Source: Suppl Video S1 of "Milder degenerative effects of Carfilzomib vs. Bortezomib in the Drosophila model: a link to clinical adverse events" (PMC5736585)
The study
The authors feed adult Drosophila flies one of two drugs that inhibit the proteasome, Carfilzomib (CFZ) or Bortezomib (BTZ), mixed into the culture medium, and compare what each does to the flies' tissues and physiology, including the heart.

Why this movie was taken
It is the untreated control in a set of three heart videos; the other two show flies given 75 μM CFZ or 5 μM BTZ for 14 days. Controls were grown in inhibitor-free medium. The exact strain and age are not given for this movie (the wild-type strains in the study are Oregon R and w1118). It is a single-panel colour view with no labels and no fluorescent marker mentioned; the text available does not describe the preparation or say which structure in the frame is the heart. About 30 s of recording; 769 frames. No clock or scale bar.

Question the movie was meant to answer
How does the heart of a fly that received no drug beat, in rate and regularity, over about 30 s?

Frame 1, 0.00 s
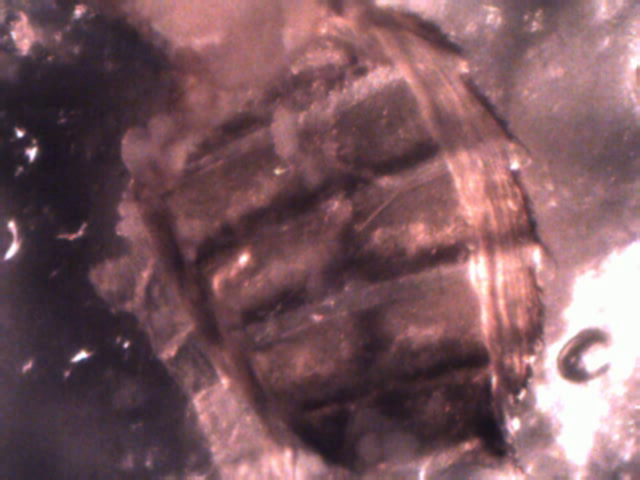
This looks like an adult fly abdomen opened from the ventral side with the gut and reproductive organs removed, so that we look onto the inner face of the dorsal body wall. The pigmented tergite bands cross it segment by segment, pale lobes that are probably fat body cling to the cut edge and midline, and a pleated, fibrous strip of lateral body wall is folded along one flank. The thorax probably lies beyond the anterior end.

In adult flies the heart is a thin muscular tube along the dorsal midline, widest at the conical chamber in the first abdominal segments. Its beat is myogenic: calcium entry and release drive actin-myosin shortening, alary muscles suspend the tube, and paired ostia admit hemolymph, which is pumped mainly toward the head. Here the best candidate is the poorly defined, partly fat-covered strip where the tergite bands are interrupted near the midline; its walls are not clearly resolved.

Proteasomes clear damaged proteins, which long-lived cardiomyocytes cannot dilute by dividing, so inhibitors might disturb the beat. This undrugged fly supplies the baseline. The tissue looks structurally intact, but one frame cannot show whether the heart is contracting or relaxed; rate and regularity must come from rhythmic tissue movement in later frames.

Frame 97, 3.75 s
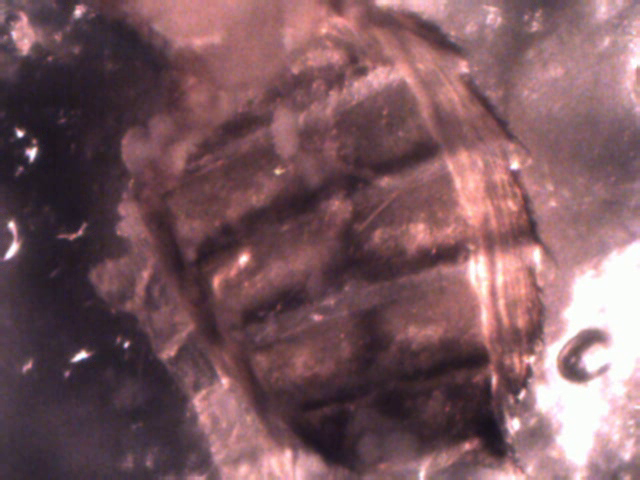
The heart is beating fast: the soft tissue along the dorsal midline makes about 14 clear excursions in these 3.75 s, between three and four per second, while the tergites, cut edges and lateral strip stay put. In each one the pale fat-body lobe in the anterior segments and the soft tissue beside it move toward the neighbouring tergite and veil its dotted inner margin. The midline tissue one segment behind moves with them as a narrow column, and within about 0.1 s everything springs back. At the start and at 3.75 s the tissue is in the same resting position.

Such local, reversible motion fits a contracting tube that drags its attached fat body, and not drift of the preparation. The tissue spends more time at rest than displaced, so the brief displacement is probably systole and the resting position diastole; in other fly hearts relaxation is the longer and more variable part of the cycle (PMC5459509). The tube's walls remain unresolved, so this is a guess.

A thin oblique strand beside the midline, perhaps a trachea, nerve or alary fibre, does not move with the beats.

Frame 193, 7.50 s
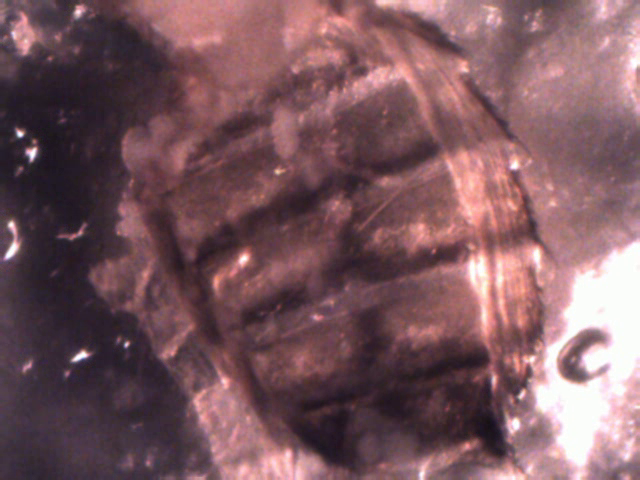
The heart keeps beating, with about 13 clear excursions of the midline tissue in this 3.75 s, again roughly three and a half per second. The view at 5.62 s catches one close to its peak: the soft anterior tissue covers the neighbouring tergite's dotted margin and the midline tissue behind gathers into a narrow column. The views at 6.88 and 7.50 s catch the tissue at rest, with the margin uncovered.

The spacing is uneven. Some excursions follow each other within about 0.16 s, and between 4.92 and 5.62 s there is only one small, partial movement. Weak filling, a weaker contraction or a stroke that fell between images could all give such a gap, so it is not yet an arrhythmia.

The oblique strand keeps its position and length through beat after beat, as do the tergites and lateral strip. If it is an alary fibre, the tube does not visibly tug it; a trachea or nerve fixed to the body wall is at least as likely.

The tissue returns to the same resting position each time, which argues against drift or contracture.

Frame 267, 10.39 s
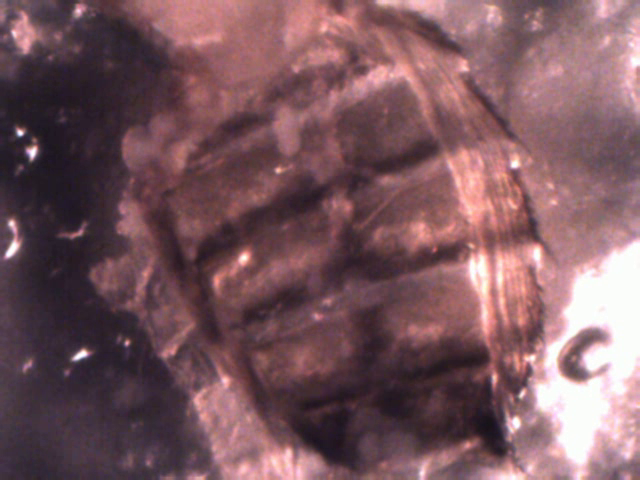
The heart is still beating, and 10.39 s catches it close to the peak of an excursion. The anterior fat-body lobe and the soft tissue beside it have moved toward the neighbouring tergite, hiding its dotted margin, and the midline tissue one segment behind stands out as a narrow column. If the brief displacement is systole, this is a contracted heart.

The rhythm is sparser here, with about eight clear excursions since 7.50 s, near 2.8 per second. Between 7.89 and 8.67 s the tissue makes only two movements of about half the usual size. Beats of uneven strength would explain this, as would full strokes that peaked between images.

The tissue in neighbouring segments moves together each time, and a glinting spot on the midline a further segment back moves in step as well. A tube contracting along its length is the simplest explanation.

By 10.39 s the whole view has also begun to shift and lose focus slightly, so the fading of the oblique strand is optical.

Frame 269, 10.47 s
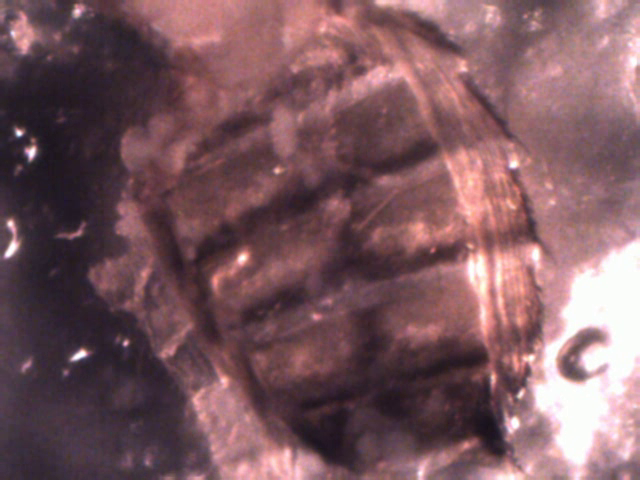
The heart probably relaxes in this step. Within about 0.08 s the midline tissue in neighbouring segments leaves its displaced position together: the narrow column behind the anterior fat-body lobe broadens and moves away from the oblique strand, the lobe moves the same way, and the neighbouring tergite's dotted margin is uncovered. This is the position in which the tissue lingers between earlier excursions, so it is the resting state and not the stroke.

A full return within one image interval is quick, but other fly hearts also relax within a fraction of a second, helped by elastic recoil of the tube and its suspension. Which position is systole remains a guess, because the tube wall is unseen.

The whole view shifts slightly in the same step and is a little blurred. The midline tissue moves clearly further than the tergites and lateral strip, so its return is real, whereas the duller oblique strand reflects focus and shows no tension.

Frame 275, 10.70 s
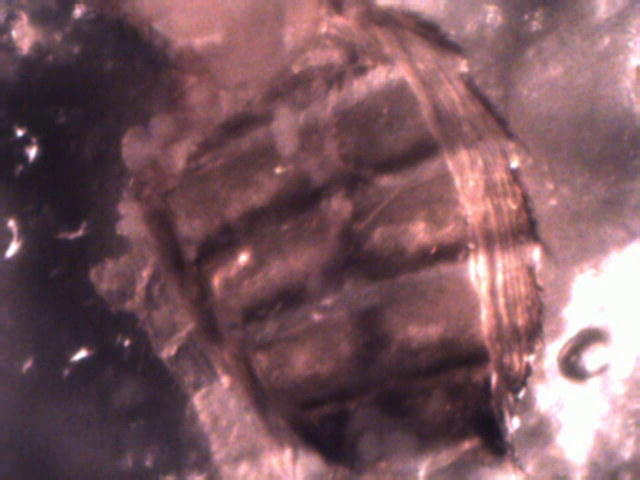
The heart makes two quick excursions in this 0.23 s. From rest at 10.47 s the midline tissue gathers into a narrow column by 10.55 s, with the anterior fat-body lobe displaced toward the neighbouring tergite. It is back at rest by 10.62 s and partly displaced again at 10.70 s.

With the excursion at 10.39 s, that makes three about 0.16 s apart, or roughly six per second for a moment. This is fast but possible: intact adult flies imaged by other means beat about four to six times a second (PMC6447591), whereas denervated, opened preparations usually run at one to three (PMC5459509). Each excursion is therefore probably a separate beat, and the second movement need not be rebound.

The excursion at 10.70 s looks smaller. It may have been caught on its way in or out, or the heart may have filled less in so short a time. The view is slightly out of focus, which softens edges but does not create the alternation.

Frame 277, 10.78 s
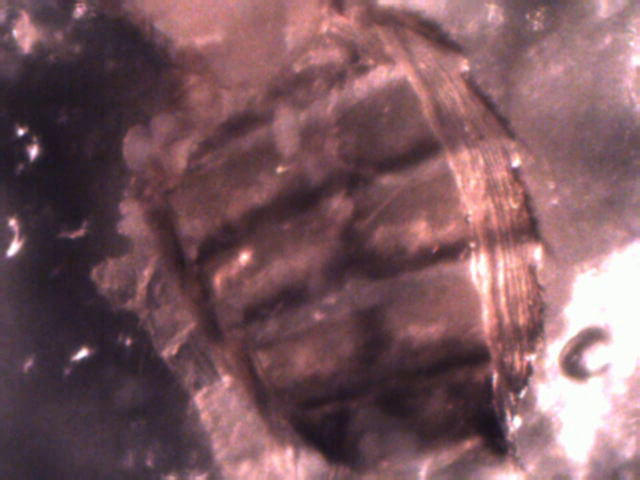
The heart probably relaxes here. By 10.78 s the midline column behind the anterior fat-body lobe has softened and merges with the tissue beside it, and the neighbouring tergite's margin is largely uncovered, so the tissue is near its resting position after the partial excursion at 10.70 s.

The preparation itself is being disturbed at the same time. The tergites, the lateral strip and loose material outside the fly all shift together, and the dorsal cuticle loses sharpness, which suggests a knock or a change of focus and not muscle contraction. The strip's fibres keep their spacing and length. The weaker oblique strand belongs to this blur.

The direction of the heart's movement can still be read, because the midline tissue moves against the static tissue around it. Its size cannot be trusted while the blur grows, and this step alone says nothing new about rate.

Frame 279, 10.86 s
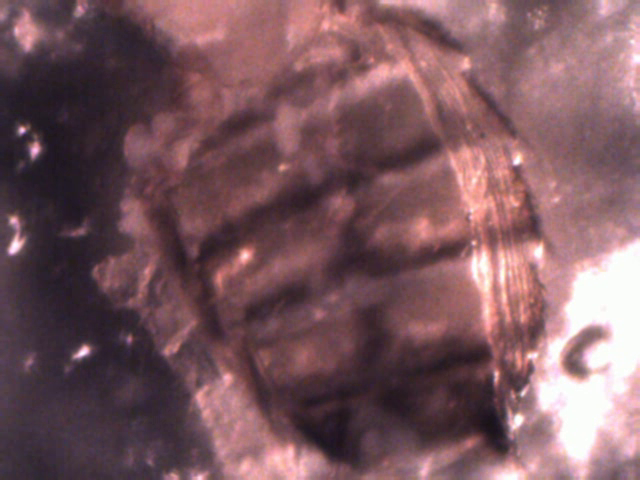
The heart shows no new excursion: the midline tissue stays close to its resting position, with the anterior tissue drawn back from the neighbouring tergite. It may simply be in diastole, but this is one of the least reliable moments of the recording.

The whole preparation is displaced, the fly and the loose material around it moving together, and the dorsal cuticle is strongly out of focus. The oblique strand fades to less than half its usual contrast and the fat-body lobe looks broad and soft for the same reason. None of these changes reports tension or swelling in the heart.

A full excursion would probably still be seen against the blurred tergite, but a small one could be missed. The lateral strip keeps its fibre spacing, so body-wall contraction is not the cause of the shift; a knock to the preparation or a refocus is more likely. No interval should be measured from this view.

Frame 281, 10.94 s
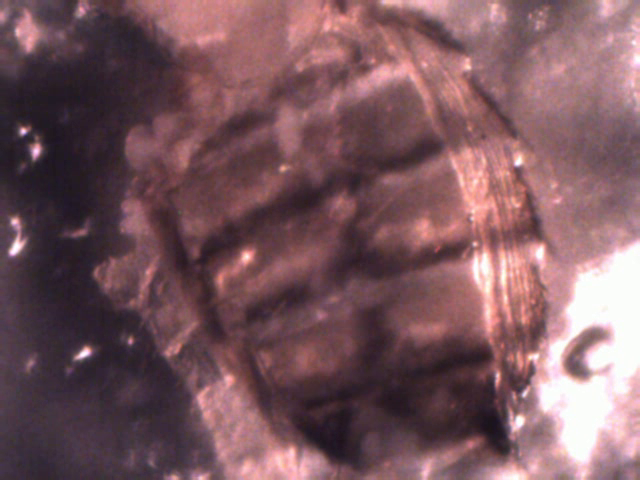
The heart again shows no clear new stroke. The anterior fat-body lobe and the midline tissue behind it stay close to their resting position, as at 10.78 and 10.86 s, so the heart may be spending about 0.2 s in diastole. A pause of that length is ordinary in this recording and is no sign of an irregular beat.

The preparation is still displaced and blurred, although the disturbance is turning: the fly, its lateral strip and the loose material outside it keep moving together, and focus on the cuticle is starting to come back. The oblique strand stays faint for that reason. A small beat could hide in this blur, so the quiet spell is likely but not certain.

The lateral strip's fibres keep their spacing, so body-wall muscle shows no sign of having caused the shift.

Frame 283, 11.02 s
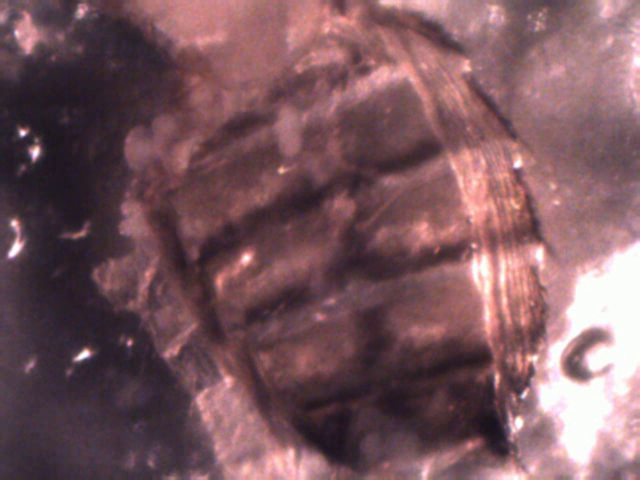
The heart has probably begun or nearly completed another excursion. By 11.02 s the midline tissue is displaced toward the oblique strand again, with a narrower, better-edged column and a more compact anterior fat-body lobe, much as at 10.70 s. If displacement is systole, this is a contraction that follows about 0.2 s of rest and not a recovery.

The interval from the excursion at 10.70 s is about 0.3 s, twice the spacing of the three quick ones before it. Either the heart paused for one beat or a small beat was hidden by the blur.

Focus is returning at the same time, and this alone explains why the strand can be traced again. The column's movement goes beyond the shift shared by the tergites, lateral strip and outside material, so it is a real heart movement, though its size is uncertain.

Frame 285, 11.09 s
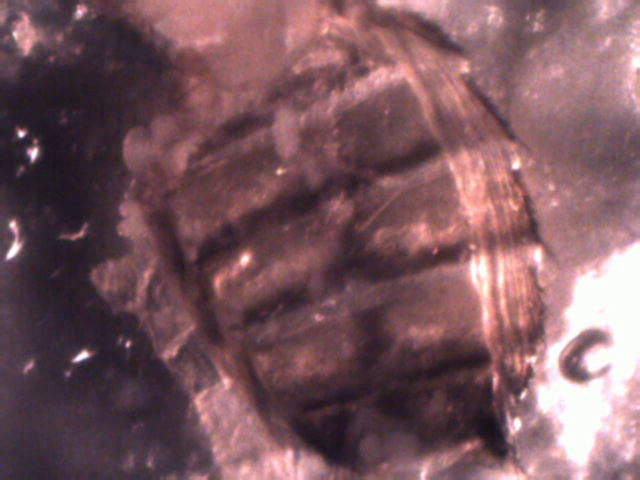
The heart has probably relaxed. By 11.09 s the midline tissue has softened and moved away from the oblique strand, the neighbouring tergite's dotted margin is uncovered, and the anterior fat-body lobe is back in place, so the tissue is in its usual resting position 0.08 s after the excursion at 11.02 s.

The preparation is settling as well. The fly and the material outside it move back together toward their earlier position, and the cuticle sharpens. The strand looks thinner and straighter because it is coming back into focus; its position relative to the tergite does not change, so it gives no evidence of being drawn taut.

An excursion that comes and goes within about 0.15 s matches those seen before the disturbance. The beat therefore seems to have continued through it unchanged.

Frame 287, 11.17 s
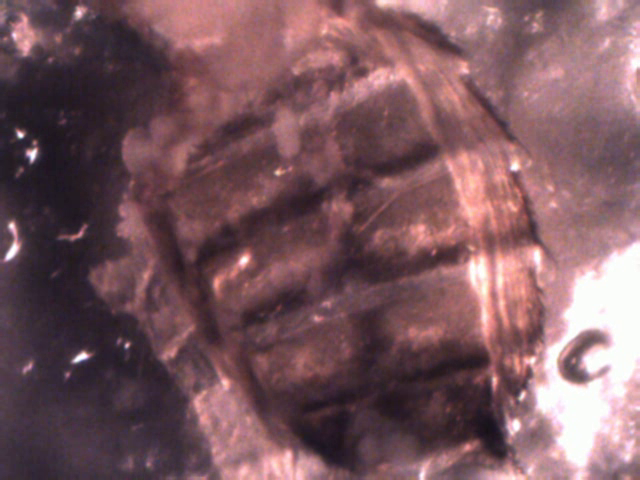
The heart is caught close to the peak of a full excursion. From rest at 11.09 s, the soft tissue beside the anterior fat-body lobe has moved over the neighbouring tergite's dotted margin by 11.17 s. The lobe has moved with it, and the midline tissue one segment behind has gathered into a narrow column. It is as large as the excursion at 10.39 s, so the beat keeps its strength.

This follows the excursion at 11.02 s by about 0.15 s, again near six per second for a moment, a pace known from intact adult fly hearts. A narrower column suits a contracted tube, but the tissue mainly slides to one side, so the tube may be tethered unevenly by the fat body, and systole remains a guess.

The oblique strand stays in place while the column beside it moves, which again suggests that it carries little of the heart's pull. The lateral strip shows no shortening.

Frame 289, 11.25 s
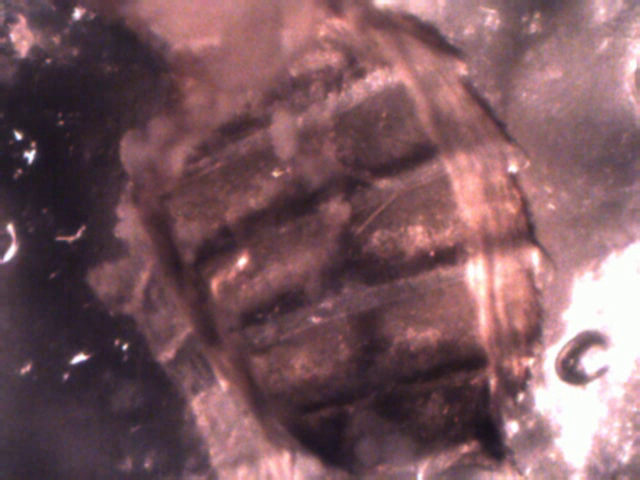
The heart is about halfway back toward rest. By 11.25 s the midline column has broadened and moved away from the oblique strand, the anterior fat-body lobe has drawn back, and the neighbouring tergite's dotted margin is partly uncovered. The spread of the tissue is the return from the 11.17 s excursion and not a new stroke.

Only half the distance is recovered in 0.08 s, whereas full returns took no longer around 10.47 and 10.62 s. The tube may have relaxed a little more slowly, or this image may have caught an earlier moment of the return.

The dorsal cuticle is now sharp again and the lateral strip softer than before, so the plane of focus has moved toward the dorsal wall. This sharpens tissue lying on the cuticle and makes the strand clearer, but it cannot move the tissue sideways. The strip's fibres keep their spacing and show no contraction.

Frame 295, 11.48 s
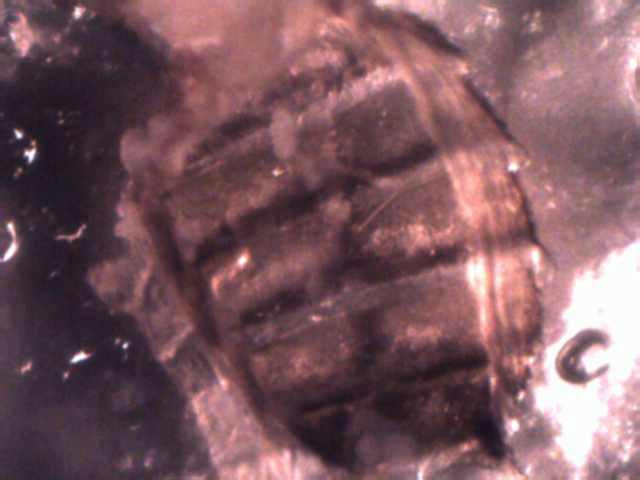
The heart makes another full excursion between these views. Having recovered only halfway at 11.25 s, the midline tissue is displaced again by 11.33 s, with the anterior tissue over the neighbouring tergite's margin. By 11.41 s it is back at rest, and it is still close to rest at 11.48 s.

The stroke at 11.33 s follows the one at 11.17 s by about 0.16 s, with incomplete relaxation between them. A short cycle leaves little time to refill, so the heart may have contracted again before its diastole was finished. Alternatively, the half-recovery was a wobble within one long contraction.

From 10.39 to 11.48 s the tissue makes six excursions, a little over five per second, so the heart ran briefly faster than in the preceding seconds. Gaps alternate between about 0.16 and 0.3 s, so even here the spacing is uneven. The oblique strand and lateral strip stay still.

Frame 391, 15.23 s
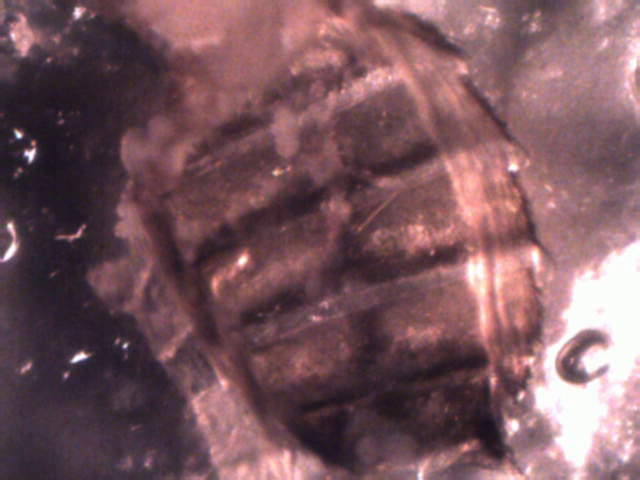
The heart beats on vigorously, with about 15 further excursions of the midline tissue by 15.23 s, roughly four per second. It is caught near full displacement at both 14.61 and 15.23 s: the soft tissue beside the anterior fat-body lobe covers the neighbouring tergite's margin, and the tissue one segment behind forms a narrow, well-edged column. At 12.73 and 13.98 s the same tissue is at rest.

The column therefore does not narrow slowly over these seconds. It narrows and recovers within about 0.1 s, many times over, and the separate views catch different beats.

Intervals between excursions range from about 0.16 to 0.4 s, with no long gap. The heart is thus more even here than between 7.89 and 8.67 s, though still not strictly regular.

The preparation has settled with its focus slightly nearer the dorsal cuticle. The tergites, lateral strip and oblique strand hold still, and the resting position of the midline is unchanged, so there is no lasting contracture.

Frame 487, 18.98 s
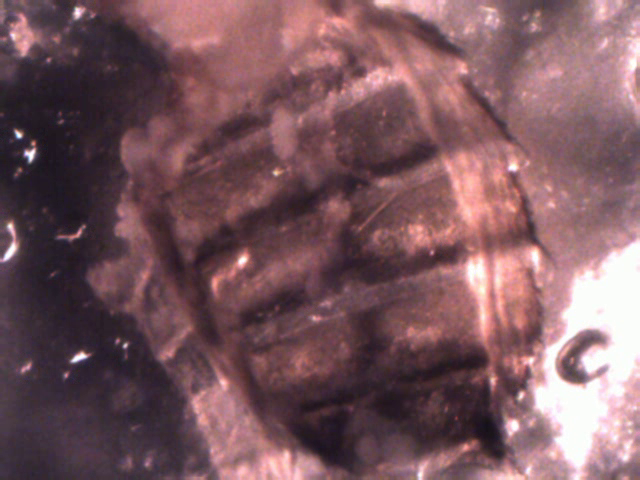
The heart keeps beating, most clearly in the anterior segment, where soft pale tissue beside the fat-body lobe repeatedly covers and uncovers the inner margin of the neighbouring tergite. The margin is veiled at 15.23 s, shows as a dotted, curved edge at 16.48 and 17.11 s, is veiled again at 17.73 s, and is clear once more at 18.98 s. The cuticle stays put, so the overlying tissue must be moving. This is where the wide conical chamber should lie, so its contraction could do this, though its wall is unresolved.

One segment behind, the narrow column of 15.23 s broadens whenever the margin is uncovered, so the two segments move in the same image each time. The oblique strand does not take part.

About 12 more excursions follow that of 15.23 s, a little over three per second, but unevenly: some are 0.16 s apart, while 17.89 to 18.59 s holds only one weak movement. The heart shows no lasting contracture, and this longest gap may be a brief pause or may hide a stroke that peaked between images.

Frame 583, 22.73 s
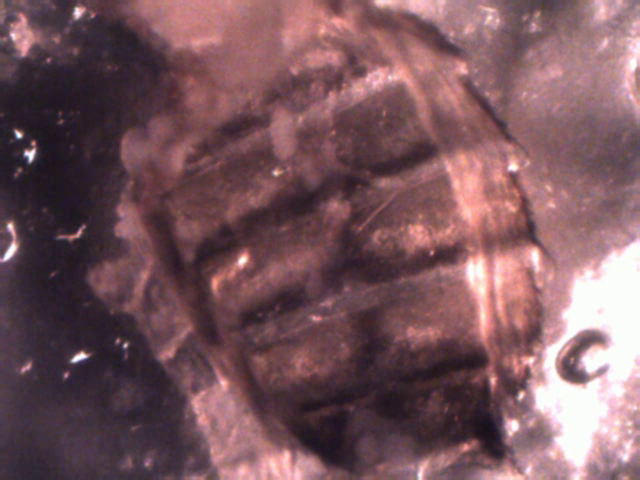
The heart is in one of its busier stretches, with about 16 excursions in 3.75 s, a little over four per second. From 19.69 to 20.47 s they come nearly every 0.16 s, about six per second, with the tissue reaching its resting position between them. The rhythm then loosens, with gaps of up to about 0.5 s.

The views at 20.23, 20.86 and 22.73 s happen to catch rest, with the neighbouring tergite's dotted margin uncovered. At 21.48 and 22.11 s the anterior tissue covers it and the midline column behind gathers.

A run of evenly spaced beats followed by looser ones suggests a pacemaker whose firing varies from second to second. In other fly hearts most of such variation lies in diastole (PMC5459509), which would fit gaps of changing length between strokes of similar size.

The tergites, lateral strip and oblique strand keep still, and the midline returns to the same resting position, so there is neither contracture nor arrest.

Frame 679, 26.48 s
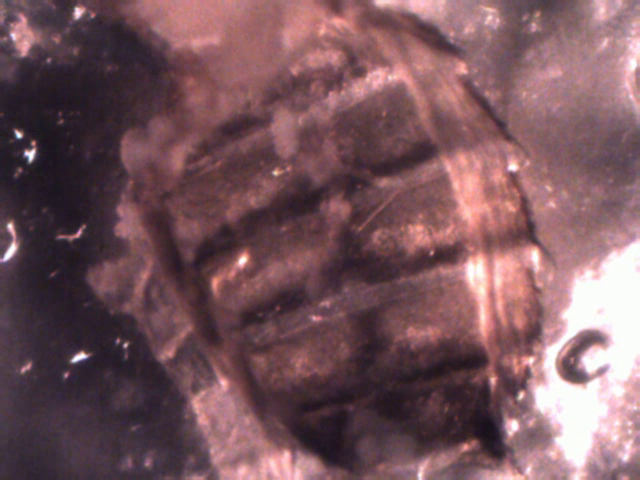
The heart still beats near the end of the recording, with about 12 clear excursions in this interval, a little over three per second. At 23.36, 25.86 and 26.48 s the midline tissue is displaced, with a narrow column behind the anterior fat-body lobe and the neighbouring tergite's margin veiled. At 23.98 and 24.61 s it is at rest, with the margin open.

This is a slower and more uneven stretch than the one before. Beats come about 0.16 s apart from 23.05 to 23.52 s, then no full excursion appears until 24.22 s, and another gap of about 0.6 s follows 25.86 s, with only a small movement in it. The beats after each gap are of normal size, so the heart has not lost strength; its diastole has probably lengthened, or some strokes fell between images.

The oblique strand keeps its place throughout, as do the tergites and lateral strip. The unchanged resting position argues against contracture, and no gap here is long enough to be called arrest.

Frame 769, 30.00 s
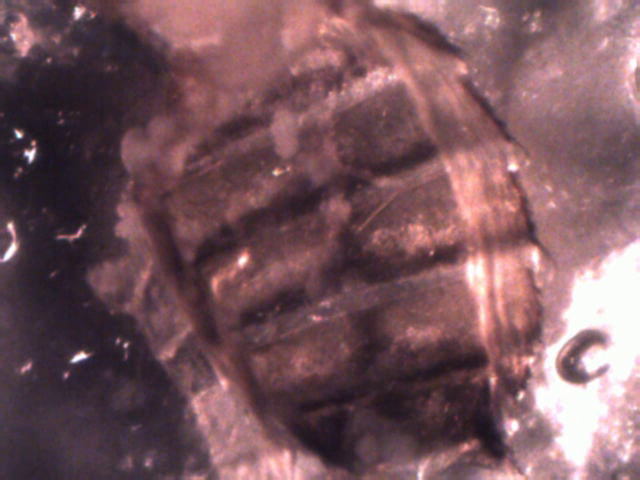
The heart is still beating at full strength as the recording ends. About 12 more excursions follow that at 26.48 s, and the last view catches one: at 30.00 s the soft anterior tissue is displaced toward the neighbouring tergite, while at 27.66 and 28.83 s it is at rest with the dotted margin open. A slight disturbance of the whole view around 28.2 s briefly softens the focus, and the beat runs on through it.

Over 30 s, this undrugged fly makes about 110 clear excursions of the midline tissue, roughly 3.6 per second, with no contracture and no arrest. The longest spell without a full excursion is about 0.8 s. Beats too brief to be caught between images would raise the true rate, and a pace of four to six per second is known for intact adult flies (PMC6447591).

The spacing is not clock-like, ranging from about 0.16 s upward. The brief displaced state is probably systole, because the tissue lingers longer in the other position, but the unresolved tube wall leaves this unproven.

